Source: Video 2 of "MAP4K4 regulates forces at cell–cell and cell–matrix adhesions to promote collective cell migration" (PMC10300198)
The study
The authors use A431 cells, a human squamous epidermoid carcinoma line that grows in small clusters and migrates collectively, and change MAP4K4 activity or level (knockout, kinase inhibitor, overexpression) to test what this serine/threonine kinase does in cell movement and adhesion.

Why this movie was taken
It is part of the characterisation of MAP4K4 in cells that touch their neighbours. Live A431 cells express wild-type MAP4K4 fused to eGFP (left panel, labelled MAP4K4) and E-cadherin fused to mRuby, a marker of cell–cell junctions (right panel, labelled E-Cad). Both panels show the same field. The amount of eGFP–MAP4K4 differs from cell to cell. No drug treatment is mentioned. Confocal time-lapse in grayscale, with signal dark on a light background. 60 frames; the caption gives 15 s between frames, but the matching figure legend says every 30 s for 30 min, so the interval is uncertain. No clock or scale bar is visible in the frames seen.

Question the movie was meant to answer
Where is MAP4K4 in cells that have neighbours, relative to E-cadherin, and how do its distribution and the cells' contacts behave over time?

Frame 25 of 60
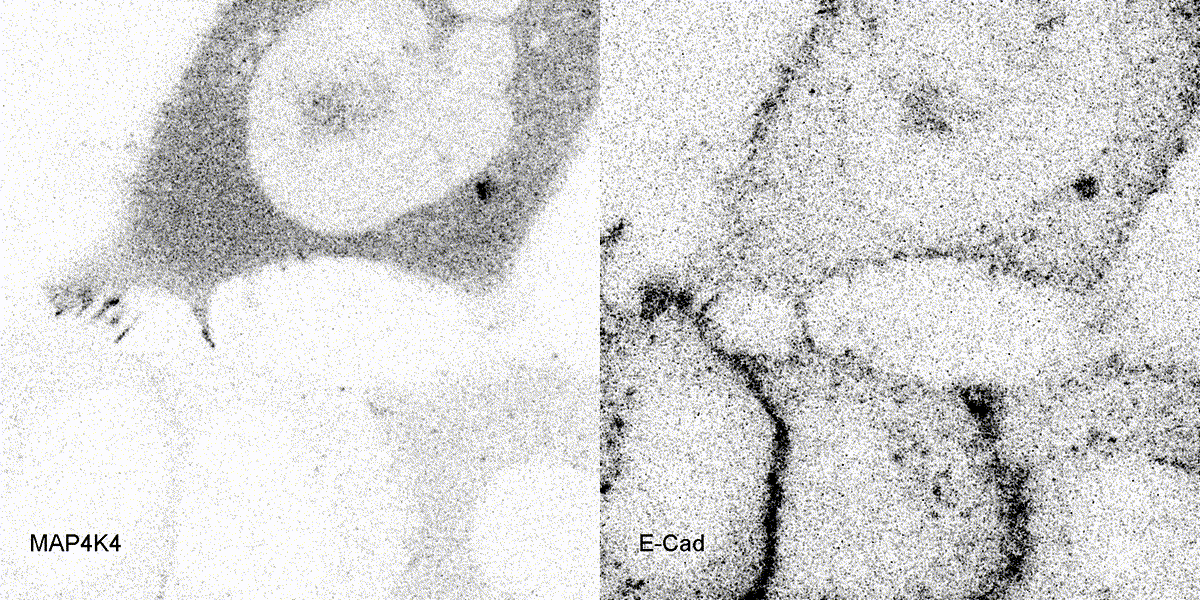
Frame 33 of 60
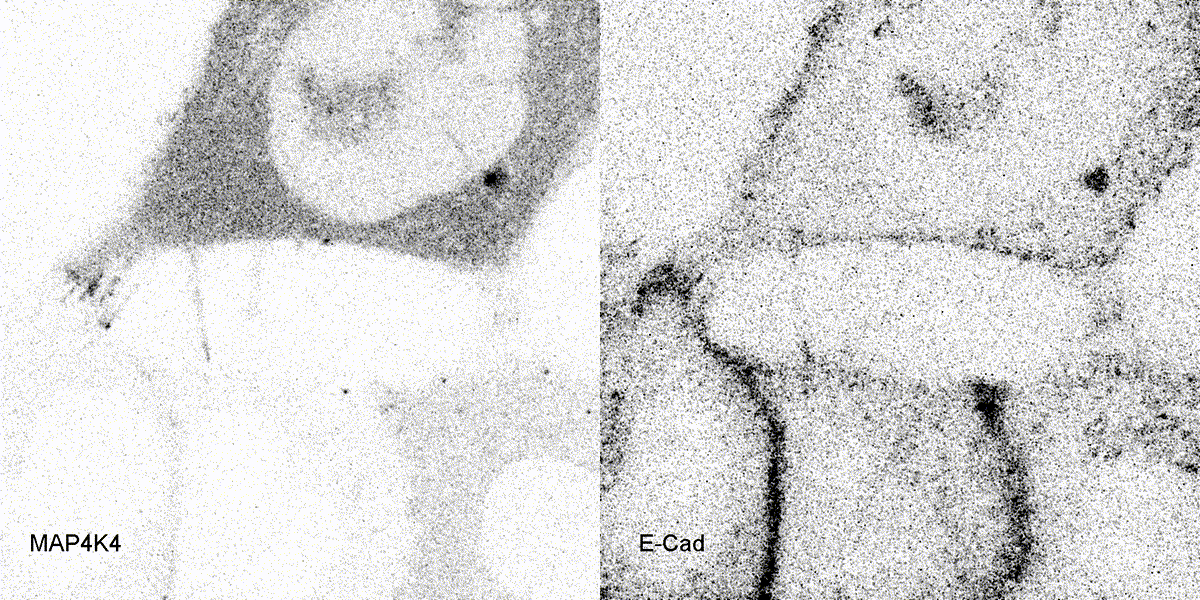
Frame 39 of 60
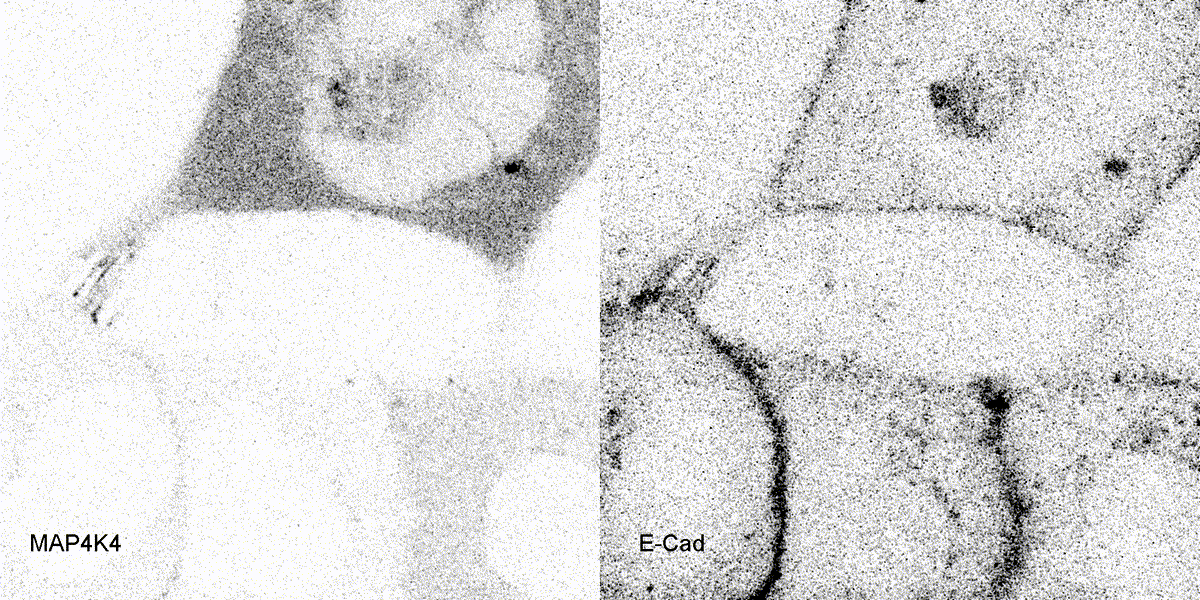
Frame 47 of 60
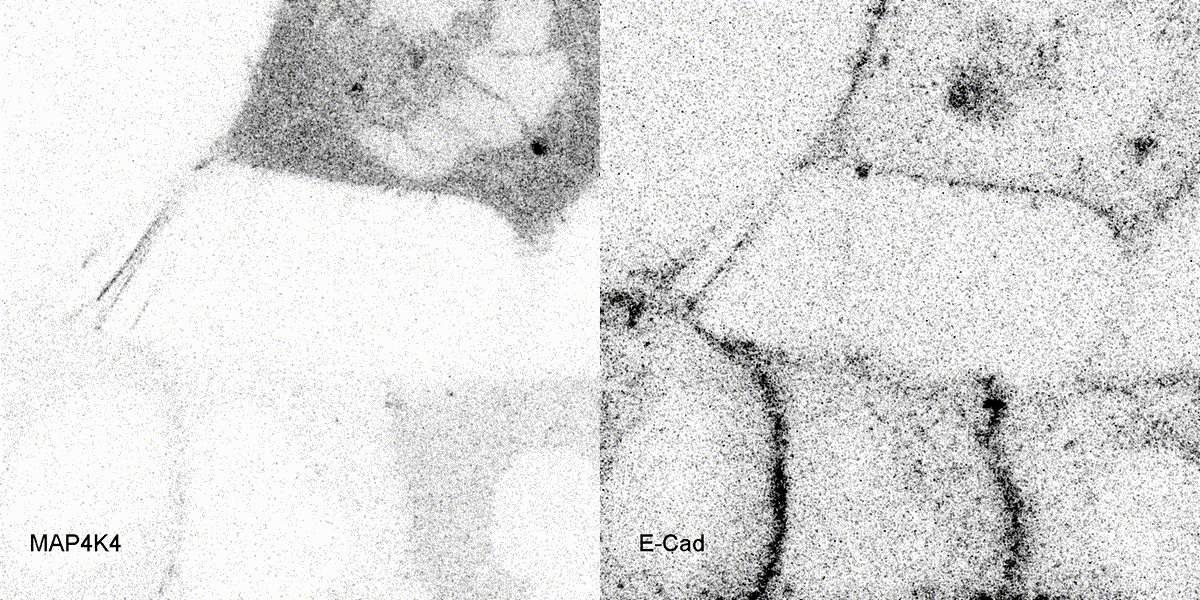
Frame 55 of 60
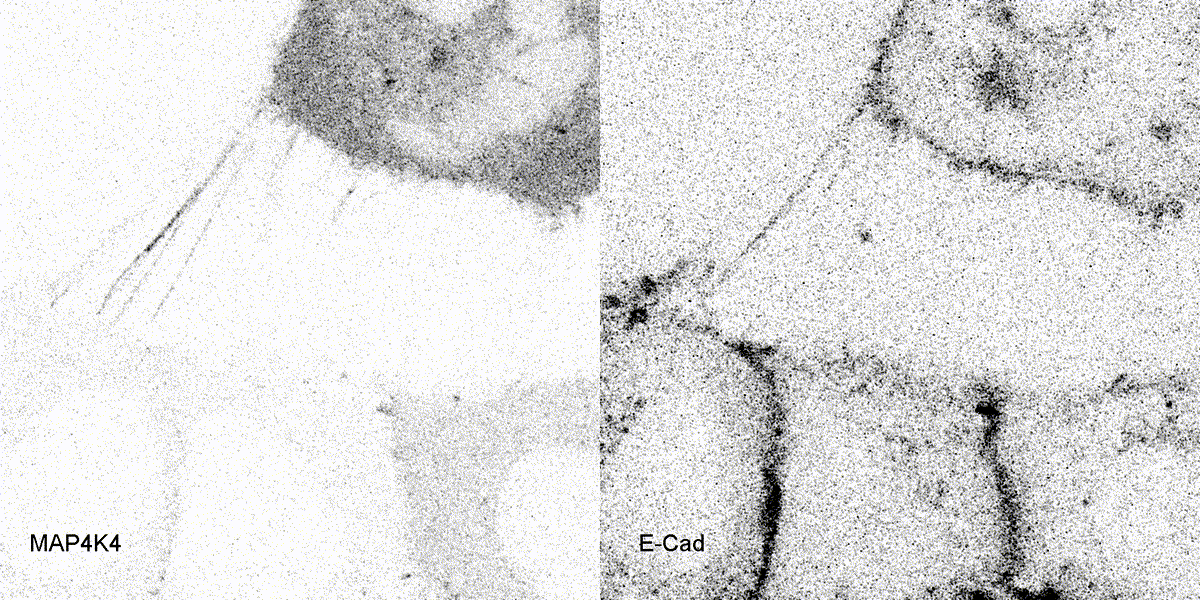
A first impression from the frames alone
MAP4K4 is denser in thin strands than cytosol filling would predict. Seen: in frames 25-27 the narrow distal end of the strand is darker than its paler, wider neck. The rod in frame 36 is darkest at its far end, and in frames 58-60 one fibre segment looks at least as dark as bulk cytoplasm although it is far thinner. Established: a fibre narrower than the optical resolution fills little of the imaging volume, so freely diffusing protein should look fainter there than in the cell body. Inference: MAP4K4 is probably bound to membrane, actin or adhesion material in these fibres. This argues against the leftover-cytosol option in note 6. The cell body may be sampled at a different height, so the comparison is not fully calibrated.

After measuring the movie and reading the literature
MAP4K4 is concentrated in patches of retraction strands
In one overexpressing cancer cell pulling away from its neighbours, some spots along its hair-thin trailing strands glow brighter for the kinase MAP4K4 than the cell's own cytoplasm, so the kinase there is probably held in place rather than left over; the paper already shows MAP4K4 on such fibres.

The deciding test, a free fluorophore and a membrane dye in the same fibres, is not available, so the binding partner stays unknown. What follows rests on three structures in one cell.

As this A431 cell with much eGFP-MAP4K4 pulls away from its neighbours it trails thin strands. To avoid picking bright noise, I located each structure on half of its pixels and measured the other half. The tip of the last central strand is 1.14-1.41 times bulk cytosol in 4 of 4 frames (24-27), while its neck falls from 0.94 to 0.34. The rod in frame 36 is 1.48 at its far end and 0.34 near the cell. A bright segment of the corner fibres exceeds cytosol in 10 of 12 frames (mean 1.21).

A strand passively filled with cytosol should not outshine well-filled cytoplasm, apart from a modest organelle correction; a 0.2-0.3 um cylinder should reach about 0.1-0.35 (model). Along the corner fibre E-cadherin is flat (42, 40, 41) where MAP4K4 differs 2.4-fold, so extra membrane or overlapping fibres do not easily explain it. Retention in patches is the best reading, about 80%.

Several results limit this. Single frames are noisy: the segment passes a 95% null in only 4 of 12. A coarser scan found only 21 of 304 off-cell peaks above cytosol, and put the segment above it in 6 of 13 frames; that filter dims thin lines, but bright patches are clearly the minority. Stretched parts of the central strand are at 0.2-0.7 of cytosol. The strand tip and rod end coincide with mRuby signal, so they are weaker evidence against thickening or debris. Video 3, the only other testable movie, has bright contact puncta but faint strands.

The segment was a fibre tip at frames 48-51 and then slid back with the cell along a neighbouring fibre; bunching may add to its brightness.

The paper already states that MAP4K4 localises at retraction fibres and shows dark beads and tips in Fig S6A,B. Fig 6A marks these very strands with arrows. Fig S5 shows pERM on fibres and fewer fibres after inhibition. Patchy retention of other proteins at fibre ends is known, for example integrin alpha5 and PIP5K1A. I found no fibre/cytosol ratio or free-GFP control in the source. This check therefore firms up a published localisation; the mechanism, including whether the CNH domain acts on fibres as it does at junctions, is untested.

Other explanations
1. Cytosol filling only: about 8% for the bright patches. Against: ratios of 1.14-1.5 where the ceiling is 1, apart from a modest correction for organelle-excluded cytosol in the bulk value. For: most of the stretched central strand (0.2-0.7 of bulk) and V3 strands need no large excess.
2. Local thickening, fibre overlap or a collapsed tip: 25-30% as a contributor to the moving segment. For: it was a free tip, then lay along another fibre. Against as sole cause: flat E-cadherin and the filling ceiling. Membrane-bound protein plus bunching remains possible at the tip and rod end, where mRuby signal also rises (139 and 134).
3. Cell body at another height: below 10% as the whole cause. The nucleus is sharply excluded and cytosol evenly bright, and the brightest cytosol was used as reference.
4. Cross-talk, autofluorescence or debris: about 3% for the segment (no mRuby rise); higher, about 15%, for the rod end, which coincides with mRuby signal in a single frame.
5. Noise and picking the maximum: unlikely for the set after held-out measurement, not excluded for single frames.

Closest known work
PMC10300198 (opened, source): same localisation in the same cells and same movie. What is left as new is only the comparison with bulk cytosol and E-cadherin, and the sliding former-tip patch in one fibre.
PMC10397319 (passages opened): integrin alpha5, PIP5K1A and PI(4,5)P2 concentrate in foci at ends and branch points of retraction fibres, with PI(4,5)P2 not spreading along the fibre. Same kind of patchy retention at fibre ends; different protein and cells, and MAP4K4 is not in the passages read.
PMC11661440 (passages opened): homologue TNIK phosphorylates ERM at the endothelial plasma membrane; Rap2 said to recruit TNIK and MAP4K4 to membrane; no fibre enrichment in the passages read.
The source's reference 17 (not opened): cited for consistent localisation and for moesin phosphorylation at focal adhesions.

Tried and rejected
Automatic off-cell maximum: often missed strands attached to the cell. Peak profiles chosen and measured on the same pixels: biased upwards, so replaced by held-out measurement. Coarse held-out scan: went against the reading; its blur understates thin lines, but kept as evidence that bright patches are few. V3 off-cell bright spot: set aside because it is also in mRuby. V5/V6: GFP too weak. Claim that all strands exceed cytosol: rejected. Saturation as cause: rejected. Searches for a separate report of MAP4K4 on retraction fibres returned only the source.

